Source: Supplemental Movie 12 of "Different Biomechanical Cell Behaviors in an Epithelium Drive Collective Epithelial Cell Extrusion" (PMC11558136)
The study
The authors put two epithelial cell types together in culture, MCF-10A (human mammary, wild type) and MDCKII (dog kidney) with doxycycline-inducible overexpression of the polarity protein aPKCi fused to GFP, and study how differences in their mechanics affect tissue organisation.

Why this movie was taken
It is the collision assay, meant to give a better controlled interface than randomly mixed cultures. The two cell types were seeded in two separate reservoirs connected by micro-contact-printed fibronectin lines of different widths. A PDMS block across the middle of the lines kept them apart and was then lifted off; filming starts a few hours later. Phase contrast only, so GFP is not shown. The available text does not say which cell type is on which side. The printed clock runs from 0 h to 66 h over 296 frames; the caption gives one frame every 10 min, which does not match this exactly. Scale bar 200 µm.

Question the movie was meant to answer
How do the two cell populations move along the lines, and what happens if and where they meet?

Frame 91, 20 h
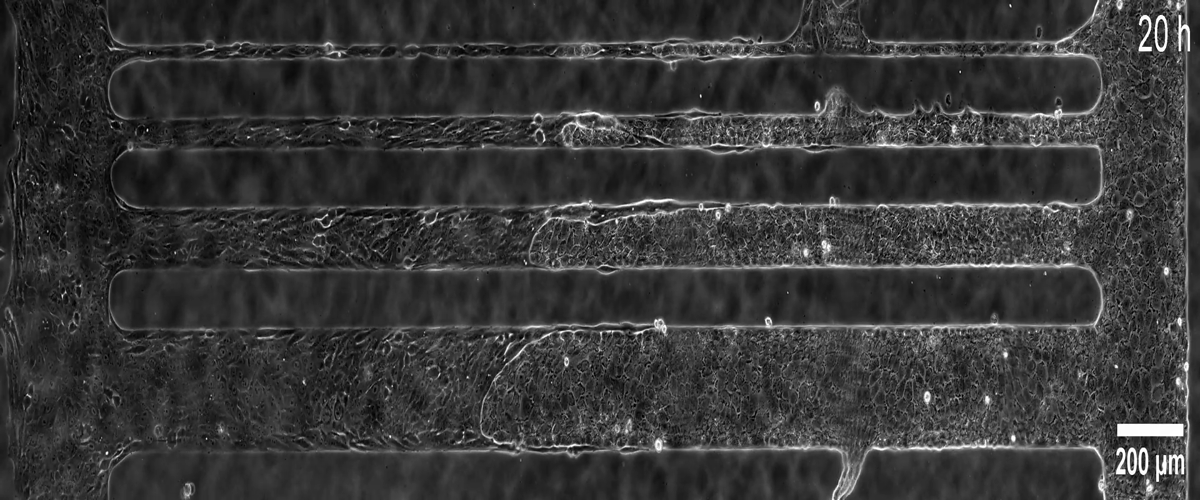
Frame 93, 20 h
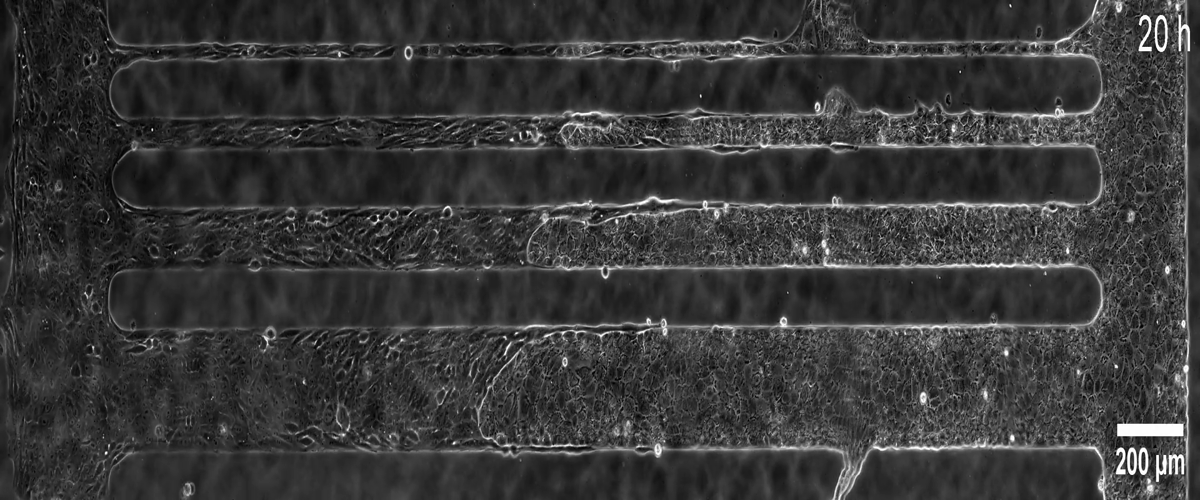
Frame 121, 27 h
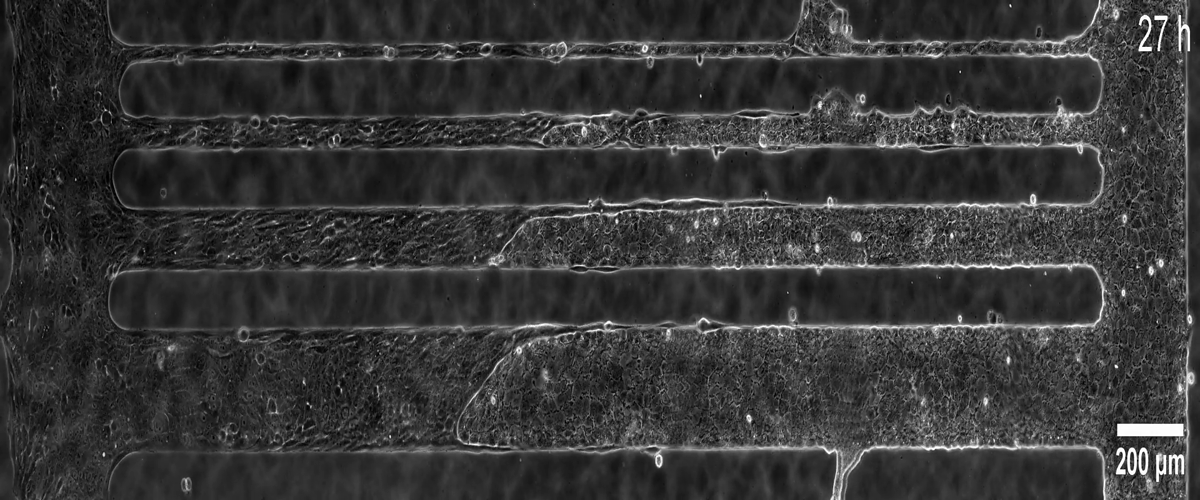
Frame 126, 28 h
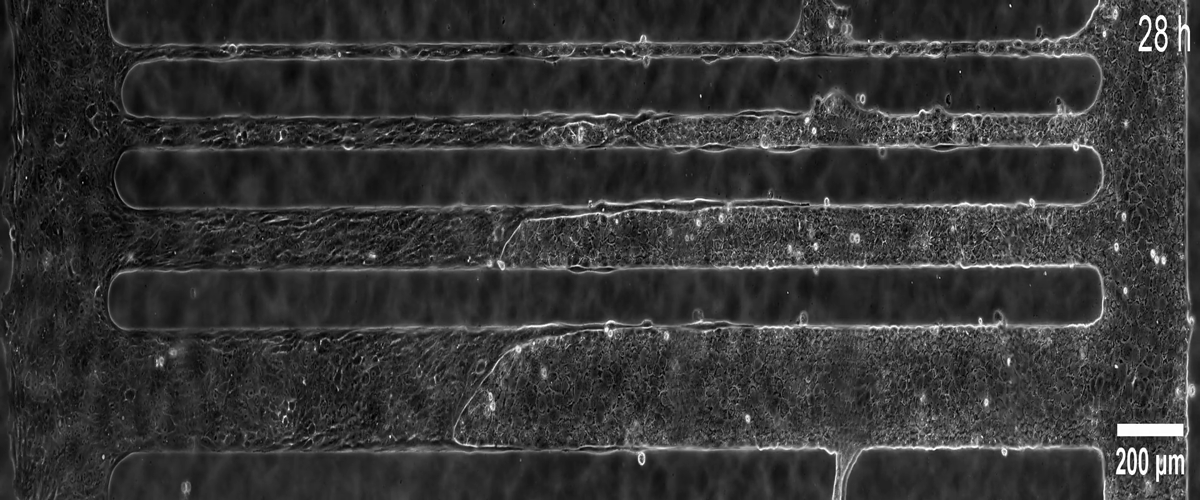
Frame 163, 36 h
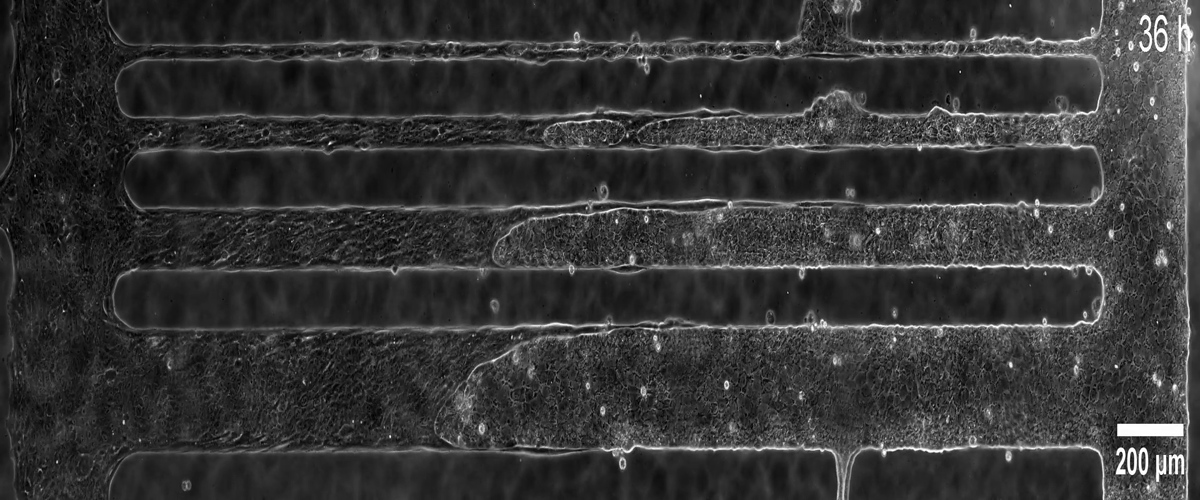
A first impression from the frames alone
The boundary tilts the same way on both wide lines: cobblestone leads along one margin, spindle cells along the other. Frames: between about 16 and 28 h both fronts change from caps to long slants. Cobblestone cells advance along the lower margin while spindle streams creep the opposite way along the upper margin, at about the same time on both lines. On the widest line the slant spans a length comparable to the line width, much more than the slight tilt of the starting gap. Established: confined elongated cells can develop shear flows, and some cell types show a preferred handedness. Inference: this may be a chiral shear at the interface, later erased by rounding under tension. Two lines are too few to exclude a shared tilt of the block, flow or substrate bias.

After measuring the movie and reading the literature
Confined breast cells stream oppositely along stripe margins
In one film, on 3 of 3 measurable strips, human breast cells that had run into dog kidney cells came to slide one way along the upper margin and the opposite way along the lower margin, and on the two wide strips the boundary between the tissues leaned to match.

What this cannot settle comes first: there is one dish, no MCF-10A-only strip, no side-swapped collision and unknown image parity. Cause and handedness are therefore untested.

The two tissues meet on printed strips, MCF-10A from the left and MDCK-GFP-aPKCi from the right (Fig 4B labels). The reported tilt is real on 2 of 2 wide lines. On the 200 um line spindle tongues first enter along both margins; the lower one is pushed back and the slant grows from about 30 um at frames 70-80 to 150 um at frame 145. The 100 um line leans the same way but earlier: it was most tilted at frames 60-70, before the quoted window.

The flow behind it is larger than the tilt. On 3 of 3 measurable lines the MCF-10A sheet comes to slide right along the upper margin and left along the lower one. Antiparallel blocks number 4 of 9 at frames 76-102, 7 of 9 at 102-126 and 9 of 9 at 126-163. The margin-to-margin difference at frames 121-140 is 12.7, 16.3 and 13.6 um/h, against -0.2 to 1.5 on the MDCK side. MDCK do carry a weak bias of the same sign (64-78% of map cells). Cell axes tilt in the same period. Drift is small, cell-free gaps read within about 2 um/h of zero, and known shifts are recovered.

The most likely reading, inferred, is the spontaneous shear known in confined elongated cells (Duclos 2018, recalled, not opened; nearest opened relative PMC9120158), expressed when collision stops the forward run. Against it, shear on the widest line starts beside the boundary, far shear there is near zero until about frame 120, and the other lines show no clean spread. A push from the MDCK side is a serious rival or trigger. Block tilt may have seeded the widest slant, but starting edges differ by eye between lines.

Handedness is weakly supported. Three agreeing lines have a one in four chance; early shear far from the boundary was zero or slightly reversed; around clusters in Movies 3 and 4 the windows split 7 to 9; and the widest line in the fixed sample of Fig 4E looks near-symmetric.

The paper reports ingression and push-back and draws the slant in Fig 4B, but I found no mention of tilt, shear or handedness. New here is a case, not a kind. The deciding experiment is MCF-10A-only strips and side-swapped collisions, scored for shear sign over many lines.

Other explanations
1. Boundary-driven: MDCK push-back on one margin forces a counterflow in MCF-10A. For: W1 onset at the boundary; W2 tilt early; MDCK moved left at f76-163. Against: MDCK flow is nearly uniform across the width, and the flow extends far from the boundary. About 30% as main cause; overlaps with the main explanation as a trigger.
2. Tilt inherited from the PDMS block. For: by eye the W1 MDCK edge led below by roughly 100 um at f1 and the edge shifts across lines in that sense. Against: W1 passed through a near-symmetric cap; W2 began nearly flat; W3 began with its upper edge leading; all ended with one shear sign. About 10% for the flow; more likely as a seed for the W1 slant.
3. Intrinsic MCF-10A handedness sets the sign. For: 3 of 3 lines. Against: 25% by chance; one dish; early shear was zero or weakly reversed; no fixed circulation around clusters (7 of 16 vs 9 of 16 windows). About 25%; compatible with the main explanation.
4. Drift, medium flow or lateral substrate bias. Against: drift under 0.3 px; medium flow would push both margins one way; MDCK on the same lines are only weakly affected. Under 5%.

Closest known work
Nearest opened: PMC9120158 (passages read): antiparallel collective streams in endothelium on grooves, modelled after Duclos et al. Same: antiparallel streams in an oriented cell sheet. Different: grooves, unconfined, one tissue. Left as new: such flow in MCF-10A on strips after collision with a second tissue, with a matching slant of the boundary.
Duclos et al. 2018 Nat Phys, 'Spontaneous shear flow in confined cellular nematics': NOT opened; from memory, tilted axis and antiparallel edge flow on stripes. Probably the true nearest result.
PMC9585451 (opened): static orientation bias on 10-400 um lines; its table of cell handedness lists MDCK (positive) and not MCF-10A; no flow or boundary.
PMC5104503 (passages): review of cell chirality; no MCF-10A hit in the passages returned.
PMC12677580 (keyword only): no MCF match.
PMC11576538 (abstract only): theory of spontaneous flow in active nematics with steps in activity.

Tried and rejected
Drift and duplicate frames: excluded. Shear on the MDCK side: weak, not absent. Shear from the start: no; far from the boundary it was zero or weakly reversed at f1-40, though W2 showed strong positive values at the MDCK edge (x530) at f20-58. Block tilt as sole cause: starting edges differ by eye while final shear agrees. MCF-10A streaming around clusters in Movies 3 and 4: 7 windows clockwise, 9 counterclockwise, 15 of 16 under 2 um/h; the largest was -2.94+-0.85; an imposed 4.43 um/h rotation was recovered as 4.46. Unconfined, so not decisive. Unpursued by-product: inside the two Movie 4 clusters 8 of 8 windows were counterclockwise, several within error, while Movie 3 was mixed. Geodesic tracing failed at f246 and f290 and is unreliable on W1 f60, f163, f200 and W2 f80. Keyword searches found no paper on MCF-10A strip shear; they are limited.

